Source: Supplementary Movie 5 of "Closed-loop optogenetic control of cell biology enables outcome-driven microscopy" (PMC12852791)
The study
The authors couple a microscope that analyses images during acquisition to optogenetics. Software segments a cell, compares its state with a user-defined target and updates the light pattern. They test this on cell migration and on nucleocytoplasmic transport.

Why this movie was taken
Most migration experiments used HT1080 cells; this one tries another cell type, the epithelial line MCF7, transiently transfected with TIAM-tagRFP-SSPB and membrane-anchored mVenus-iLID-CAAX. Blue light is meant to recruit TIAM1, an upstream effector of RAC1, to the plasma membrane locally. Fluorescence is shown in inverted grey (darker is brighter); which of the two fluorescent tags is shown is not stated. Blue overlay: area lit by the 470 nm LED, chosen by the controller as the cell region closest to the next point on the path. Dashed yellow square: desired path for the cell centroid. Single panel. The methods give a 60 s imaging interval for migration experiments; the printed clock (apparently h:min) runs from 00:00 to 27:48 h. Scale bar 10 µm.

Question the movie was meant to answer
How does a transfected MCF7 cell behave when the controller repeatedly updates local illumination according to a preset path?

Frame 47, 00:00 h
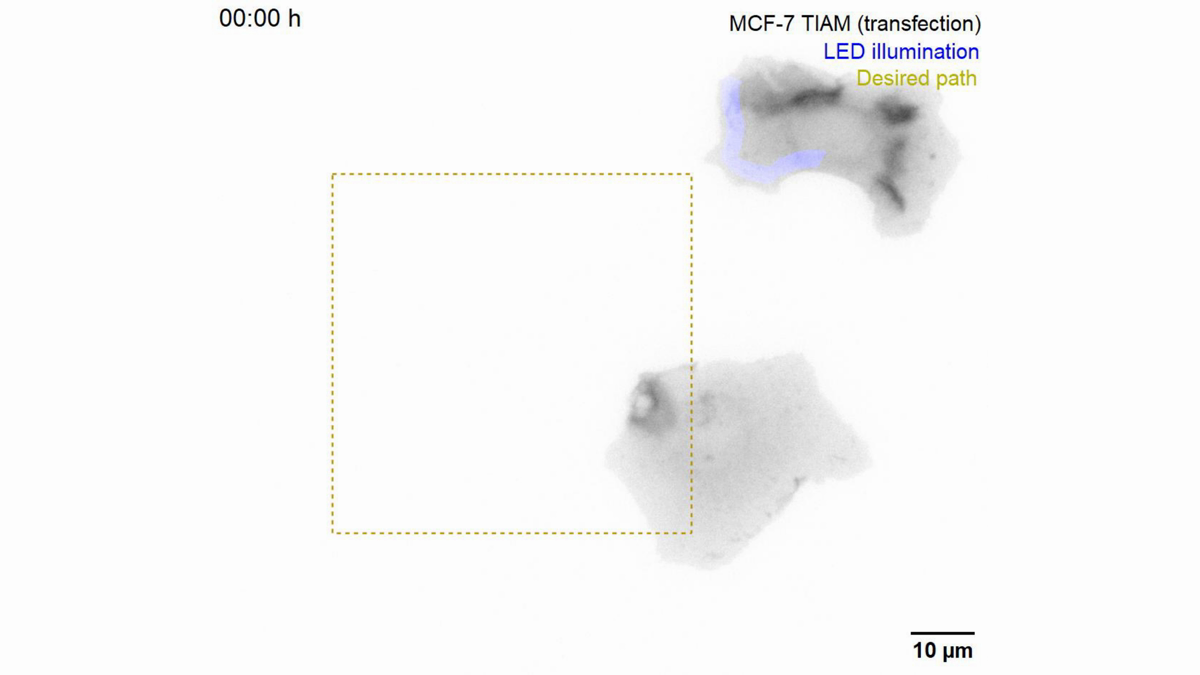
Two transfected MCF7 cells lie spread and apart on the substrate, and the controller has chosen one to steer. In these cells blue light should open iLID, held in the membrane by its CAAX anchor, so that it binds SSPB and pulls TIAM1 to the lit membrane. TIAM1 is a RAC1 exchange factor; in other cells, RAC1-GTP drives Arp2/3 actin branching through the WAVE complex, pushing out a lamellipodium. Because iLID reverts in the dark within minutes, the front must be renewed by fresh light. The experiment asks whether a local RAC1 bias can set direction in an epithelial line that normally holds to neighbours and migrates poorly alone.

The steered cell is lit along the margin facing the nearest corner of the path, which its body has not reached. It has no single clear front: broad lobes at both ends are joined by a smooth concave edge, which probably spans between adhesions under contractile tension. Dense bands of reporter inside both lobes are probably membrane folds or ruffles, or thicker cytoplasm; they lie mostly outside the lit strip, so they are not evidence of recruitment. The second cell, flatter and dimmer, straddles the path unlit, making it a useful though imperfect comparison and a possible obstacle.

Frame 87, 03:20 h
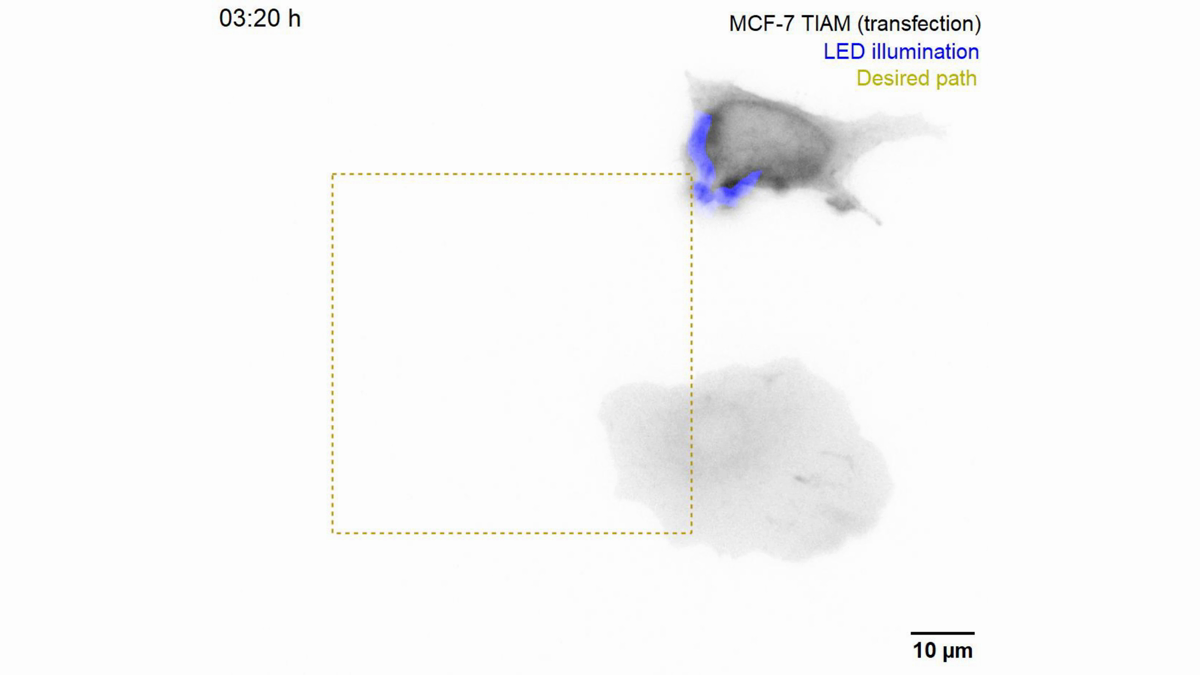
The steered cell has begun to polarise toward the light, and its tail accounts for much of the net shift. For the first 100 minutes the lit margin pushed a thin lamella toward the path corner, as local RAC1-driven actin assembly would predict, while the opposite lobe stayed spread. Between about 01:40 and 02:12 that far lobe collapsed into thin tethers, probably because myosin contraction overcame its adhesions. The lit front also drew back before partly re-extending, so the cell contracted as a whole, and its body is now compact and dense mainly because it is thicker. Contraction following front-rear tension is likely, but light stress or a spontaneous shape change could look similar. Dense reporter near the lit edge may include recruited TIAM1, yet folded membrane and thickness confound it.

The original dense bands rearranged within half an hour, favouring ruffles. The unlit neighbour ruffles transiently and rounds its outline but stays spread in place, so protrusive activity alone does not move it.

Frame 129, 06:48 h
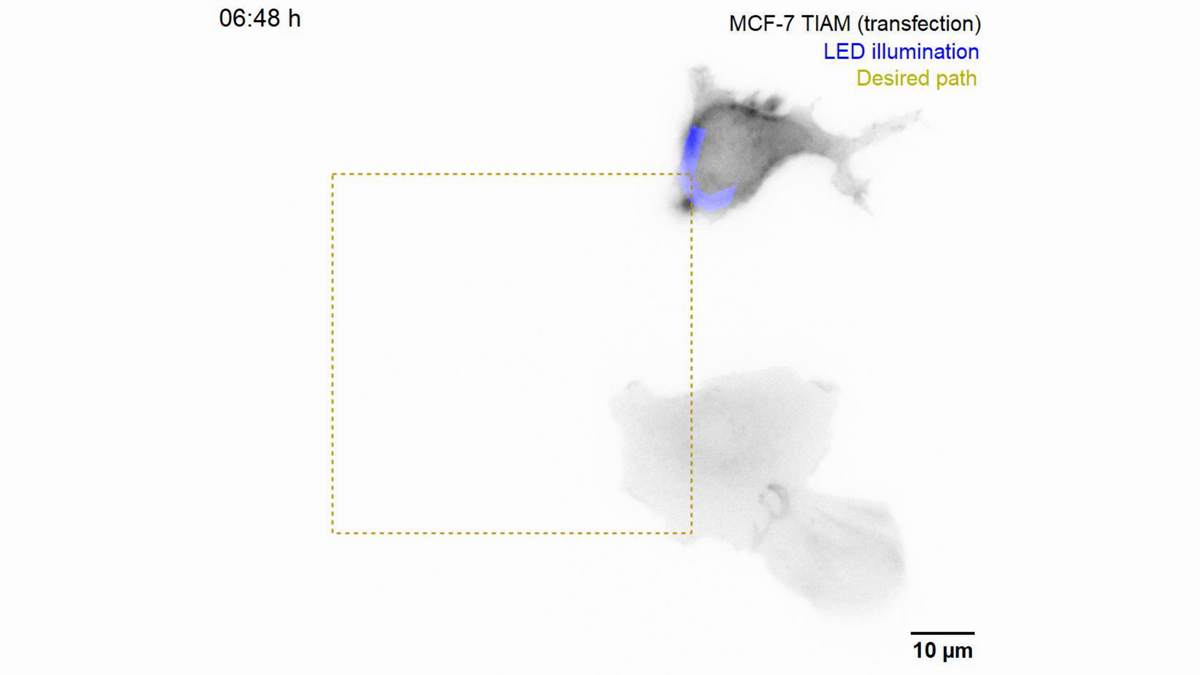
The steered cell has turned toward the path corner but has gained little ground. Its lit margin is only slightly farther forward after three and a half hours, while the cell body, with the pale area that is probably the nucleus, has moved several micrometres toward the light. The rear has narrowed into a taper on branched tethers that still hold. Protrusion is clearly not the only limit: ruffles and spikes burst from the lit corner around 05:04–05:40, then mostly folded back, suggesting new lamella that failed to form lasting adhesions. Ruffles also appear on the unlit far margin, so RAC1 activity is probably not confined to the light.

The unlit neighbour notches from about 03:52 and sends out a thin lobe, joined to its body at a folded waist. From about 04:40 a very faint ring lies just beyond the lobe, probably the outline of a round cell that carries almost no reporter, as transient transfection leaves many cells unlabelled. The lobe begins to spread over it. Only the main body shows a nucleus-like pale disc, so the lobe is probably a lamella of one labelled cell rather than a second cell.

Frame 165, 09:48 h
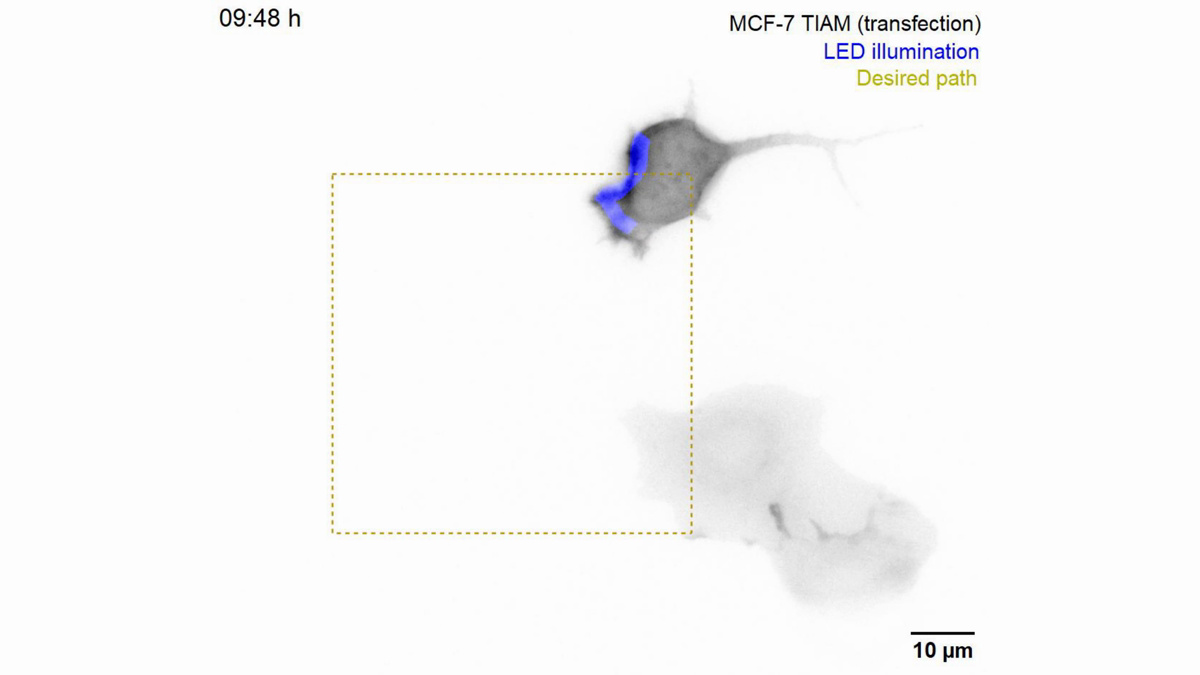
The steered cell has now begun to crawl: its body and probable nucleus move about 10 µm toward the lit side in three hours, bringing it over the path corner. Ruffles burst from the lit front around 07:48–08:20, partly fold back by 08:48, then re-extend, so advance comes from repeated protrusion, some of which probably gains adhesion. Ruffles also flare near the tail base at 07:20 and 08:48, but by 09:20 they are almost all at the lit front, as expected if local RAC1 activation reinforces one front.

The tail tips barely move while the body pulls away, drawing the broad taper into a thin process about 30 µm long. Its adhesions still hold, so rear release probably slows the cell.

The dim, unlit neighbour keeps its overall position but broadens its lobe, closing the notch by 09:48 with dense folds across the waist. The faint ring beyond it is covered further, so the lobe is probably spreading over the nearly unlabelled round cell; the paler patch within it would then be thin membrane stretched over that cell.

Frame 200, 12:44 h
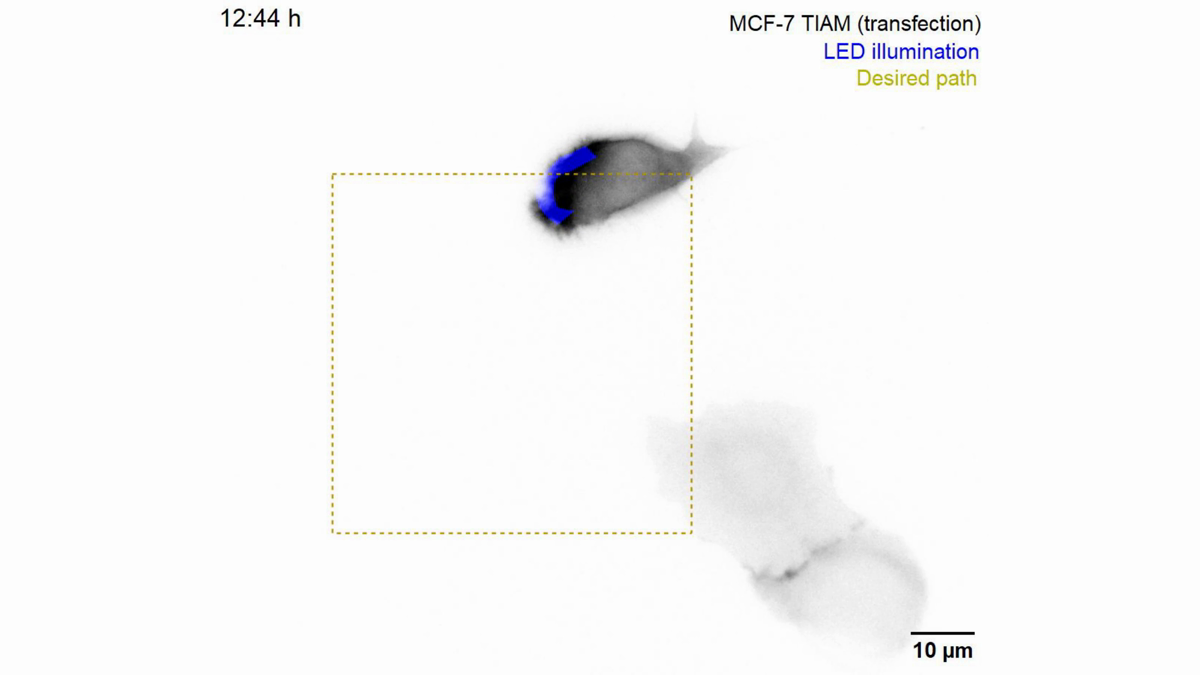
The steered cell's front breaks from its slow phase and pushes along the first side of the path. It gained only about 3 µm in the two hours to 11:44, then roughly 6–7 µm in the last hour, while the body lengthened into a wedge pointing toward the light. The tail process thinned and had almost lost its side branch by 11:20, but was still drawn out shortly before 12:44, when only a short stub remains. Its distal adhesions have therefore probably let go, reducing the drag I suspected. Because the front was already advancing before then, release probably did not start the push. A spike anchored near the path corner stays put while the body slides past it.

Reporter becomes denser along and just behind the lit front, as TIAM1 recruitment predicts, though ruffled, thick membrane would look similar. The cell's total reporter signal also rises by about a fifth from 09:48, so continuing transgene expression, or brighter excitation nearer the centre of the field, may contribute.

The unlit neighbour's folds gather into a continuous dense seam at the base of its lobe, probably where its membrane bends up over the rim of the nearly unlabelled round cell, perhaps with cadherin contacts.

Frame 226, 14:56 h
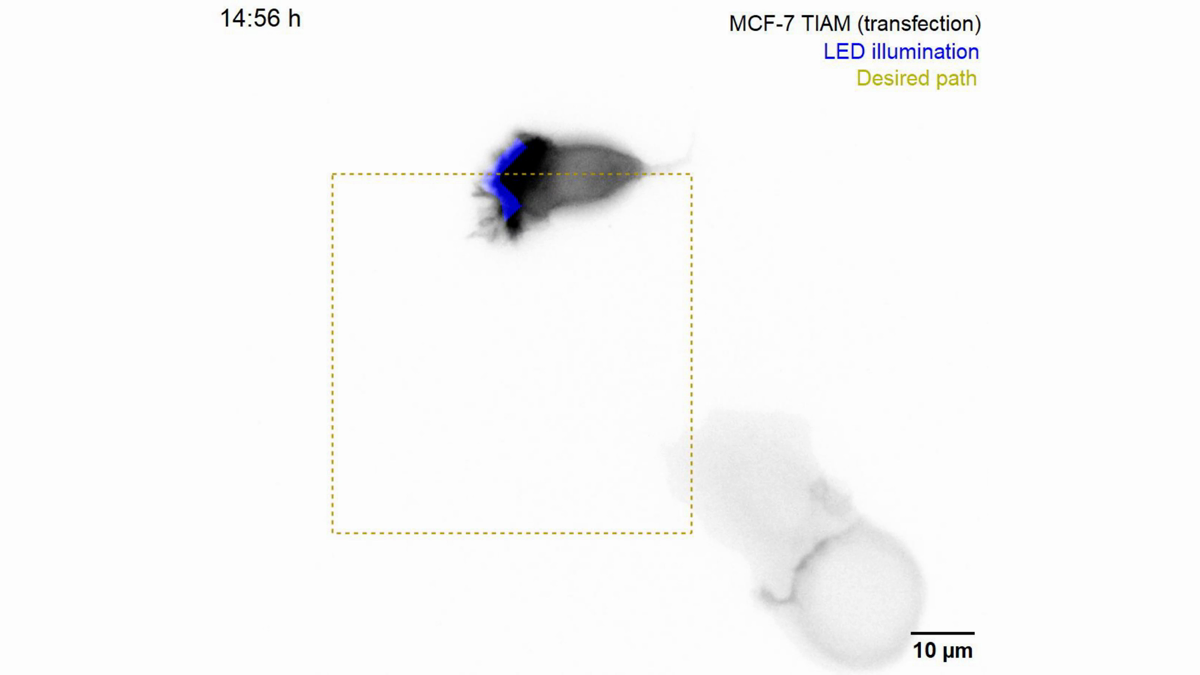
The steered cell keeps travelling along the first side of the path, but rear and front move in turn, and the body still averages only about 4 µm per hour. Until about 13:32 its lit front barely gained ground while the rear stub pulled in, making the body shorter and rounder behind. From 13:52 to 14:56 the front gained roughly 5–6 µm, with new spikes reaching farther, and the body followed. This resembles a crawling cycle in which myosin contraction retracts the rear before actin pushes again, though I cannot see either.

The front also spread sideways into a ruffled fan, densest along and behind the light. RAC1 activity probably spans this edge, although folded membrane is also dense and the front is now too dense on this display for further gain to show. Spikes extend just outside the lit strip, so protrusion is not strictly confined to it.

A thread still ties the tail to the anchored spike near the corner. Losing the long tail has not yet made the body faster, so drag alone did not set its speed.

The unlit neighbour's lobe now outlines a nearly circular pale disc. Its interior carries only about half the signal of the flat sheet beside it, whereas a rounded labelled cell should look denser. It is therefore probably thin membrane draped over the round, nearly unlabelled cell.

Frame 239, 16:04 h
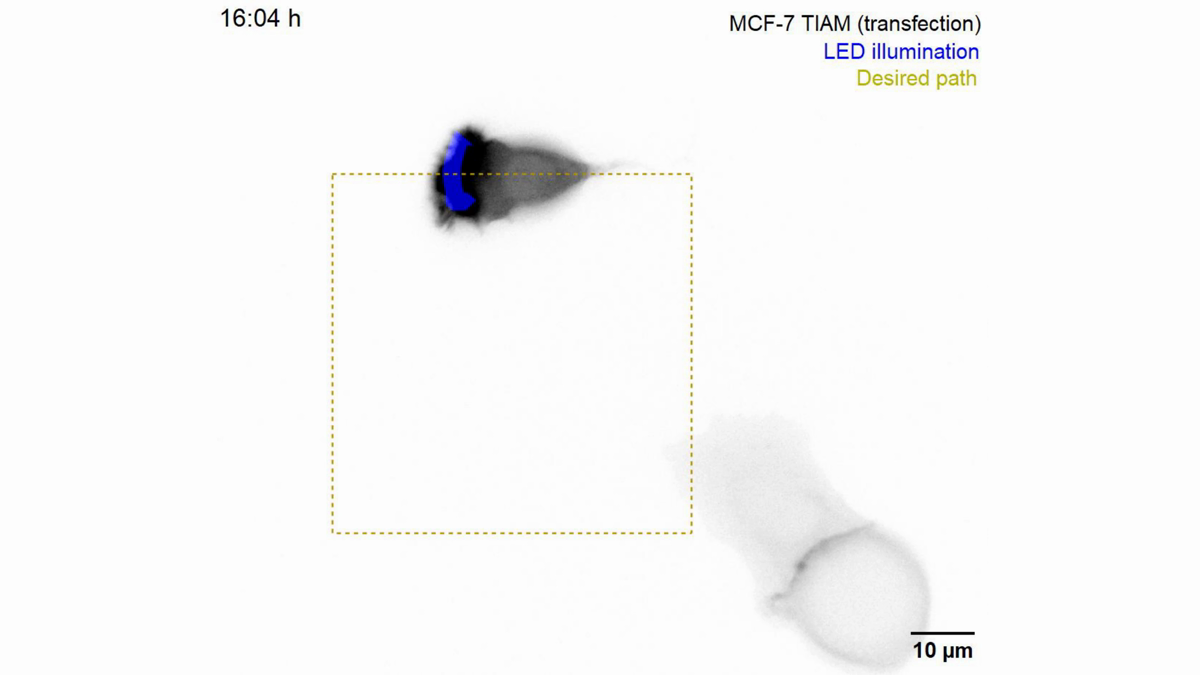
The steered cell now moves as a persistent unit at about 8 µm per hour, twice its previous pace: front and rear each advance about 8–9 µm in 68 minutes, so its length hardly changes and its long axis lies along the path. The rear pulls in steadily, while the front gains until about 15:32, pauses until 15:52, then advances roughly 3 µm more. Retraction therefore continues through pauses in protrusion, so the strict turn-taking I described earlier has given way to overlapping phases, probably with sustained contraction behind intermittent actin growth.

The forward spikes fold back by 15:16 and the ragged fan becomes a blunt front. Later spikes on its flanks are brief, consistent with one dominant, RAC1-driven front, although persistence could partly be the cell's own polarity. The tail thread thins without visibly slowing the body. The cell's total reporter is now about half as high again as at 08:00, so rising TIAM1 expression could help explain the faster pace, though uneven illumination could inflate the rise.

The pale disc under the unlit neighbour's lobe stays round without dividing, while the labelled cell's own body narrows and the fold beside their seam smooths out.

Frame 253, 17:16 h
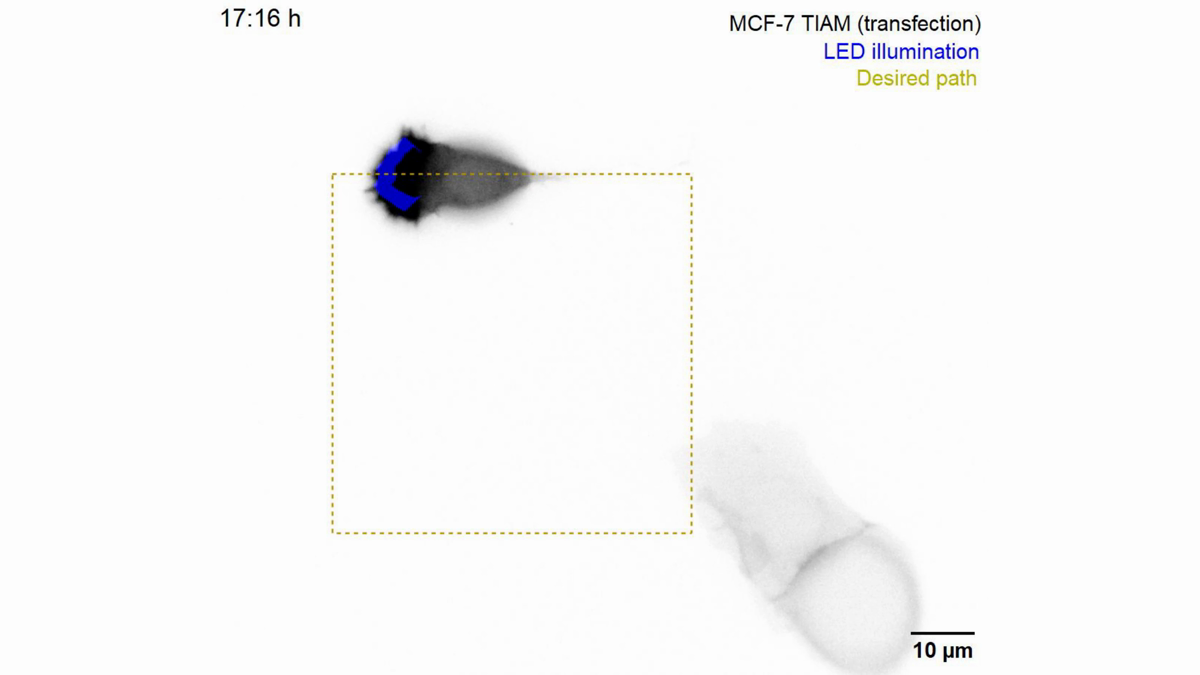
The steered cell keeps its polarity and its pace, with front and rear each gaining roughly 10 µm in 72 minutes, about the same speed as before. The rear cone pulls in almost evenly, while the lit front advances in steps, by 16:12, 16:48 and 17:16, with slow spells between. This supports the view of sustained contraction behind intermittent actin growth. Spikes that flare from the front's flanks around 16:28 fold back within minutes, and the blunt front ends up convex and aligned with the path, so one RAC1-biased edge probably still dominates. The cell has not yet had to turn, so its own persistence could explain much of this.

The long tail thread fades to a short stub with no change in speed, so it has parted or become too thin to detect.

The pale disc beneath the unlit neighbour's lobe becomes oval without dividing. Its curved seam straightens as the labelled cell's margin wrinkles and partly withdraws, suggesting that tension in the draped membrane has shifted and may be squeezing the covered cell.

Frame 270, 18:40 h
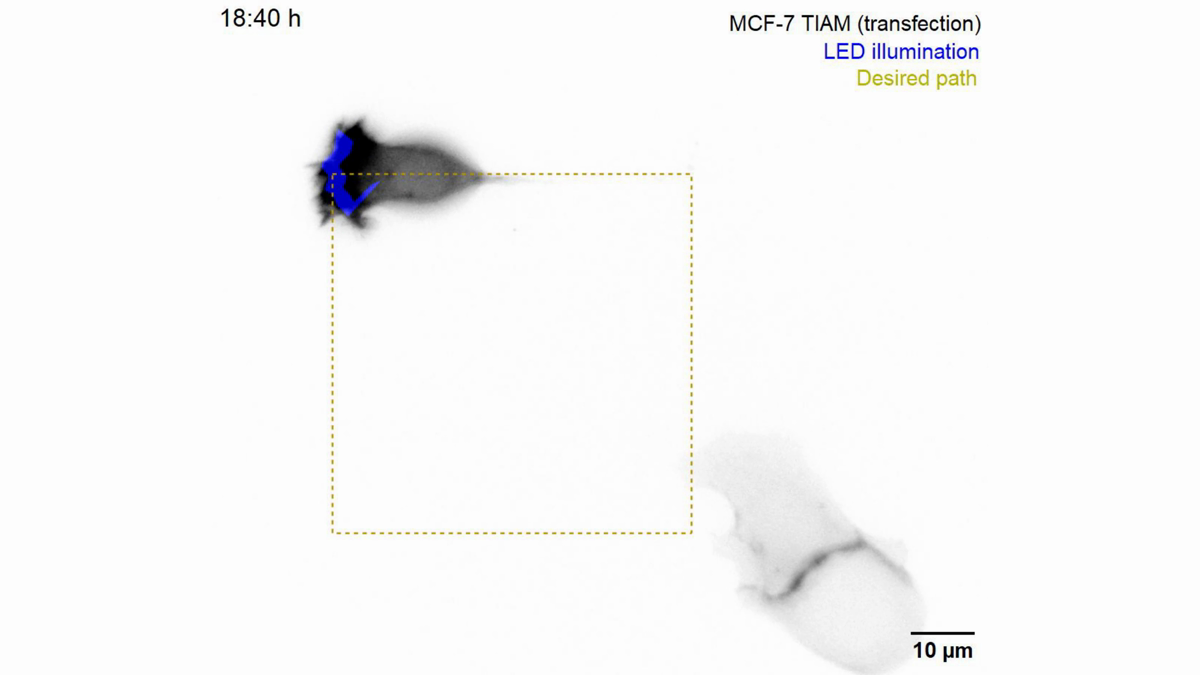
The steered cell brings its front past the corner of the path but has not turned. The controller steers by the centroid, the bulk of the body is still 8–10 µm short, and the light keeps to the leading end, so the next target probably still lies ahead along this side. Front and rear gain about 9 and 7–8 µm in 84 minutes, slightly slower than before. The rear retracts steadily until about 17:56, then slows until 18:28.

The front alternates between two forms: spikes smooth into a rounded cap by 17:48, and after 18:12 it spreads sideways into a ragged fan, with a narrower neck behind. RAC1-driven actin growth probably now runs along a wider edge that adheres and pulls the body forward, though both flanks spread, so this is not yet steering. A faint thread still trails the tail, so either it never fully parted or a new retraction fibre has formed.

The unlit neighbour's seam thickens and darkens without light, probably through membrane overlap or folding, while its free margin pulls back into a scalloped bite. The covered round cell loses its smooth oval outline without dividing.

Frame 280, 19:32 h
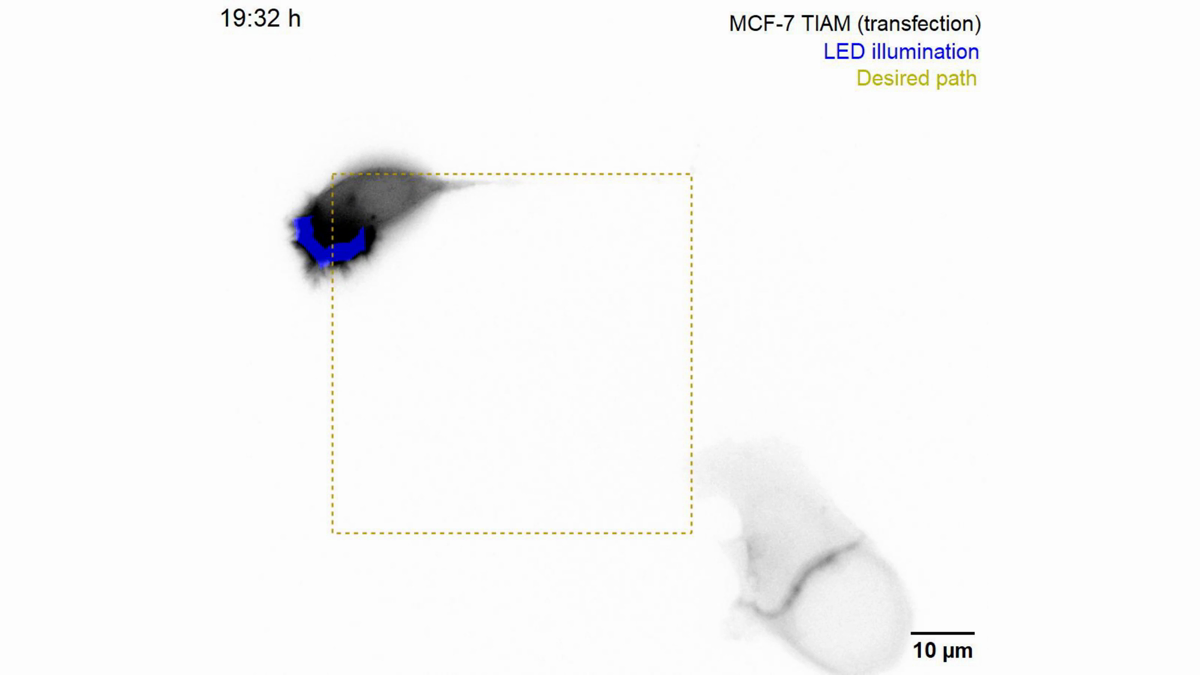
The steered cell makes its first turn, by pivoting its existing front rather than building a second one. By 18:52 the light wraps onto the flank facing the path's next side, while the centroid is still about 7 µm short of the corner, and by 19:08 the opposite flank has collapsed, leaving thin retraction fibres that fade after 19:16. The dense, ruffled front then advances along the new side, reaching about 8 µm farther that way by 19:32. Renewed TIAM1 recruitment probably sustains RAC1-driven actin growth on the lit flank, while RAC1 activity decays on the flank left dark. This is the best evidence so far against persistence alone, although one turn could be spontaneous.

The rear gains only about 5–6 µm, still along the old side, so the body bends and tilts as it is pulled around. Because the light shifts before the centroid reaches the corner, the controller's target probably lies some way ahead of the cell.

The round cell covered by the unlit neighbour regains a smooth outline without dividing.

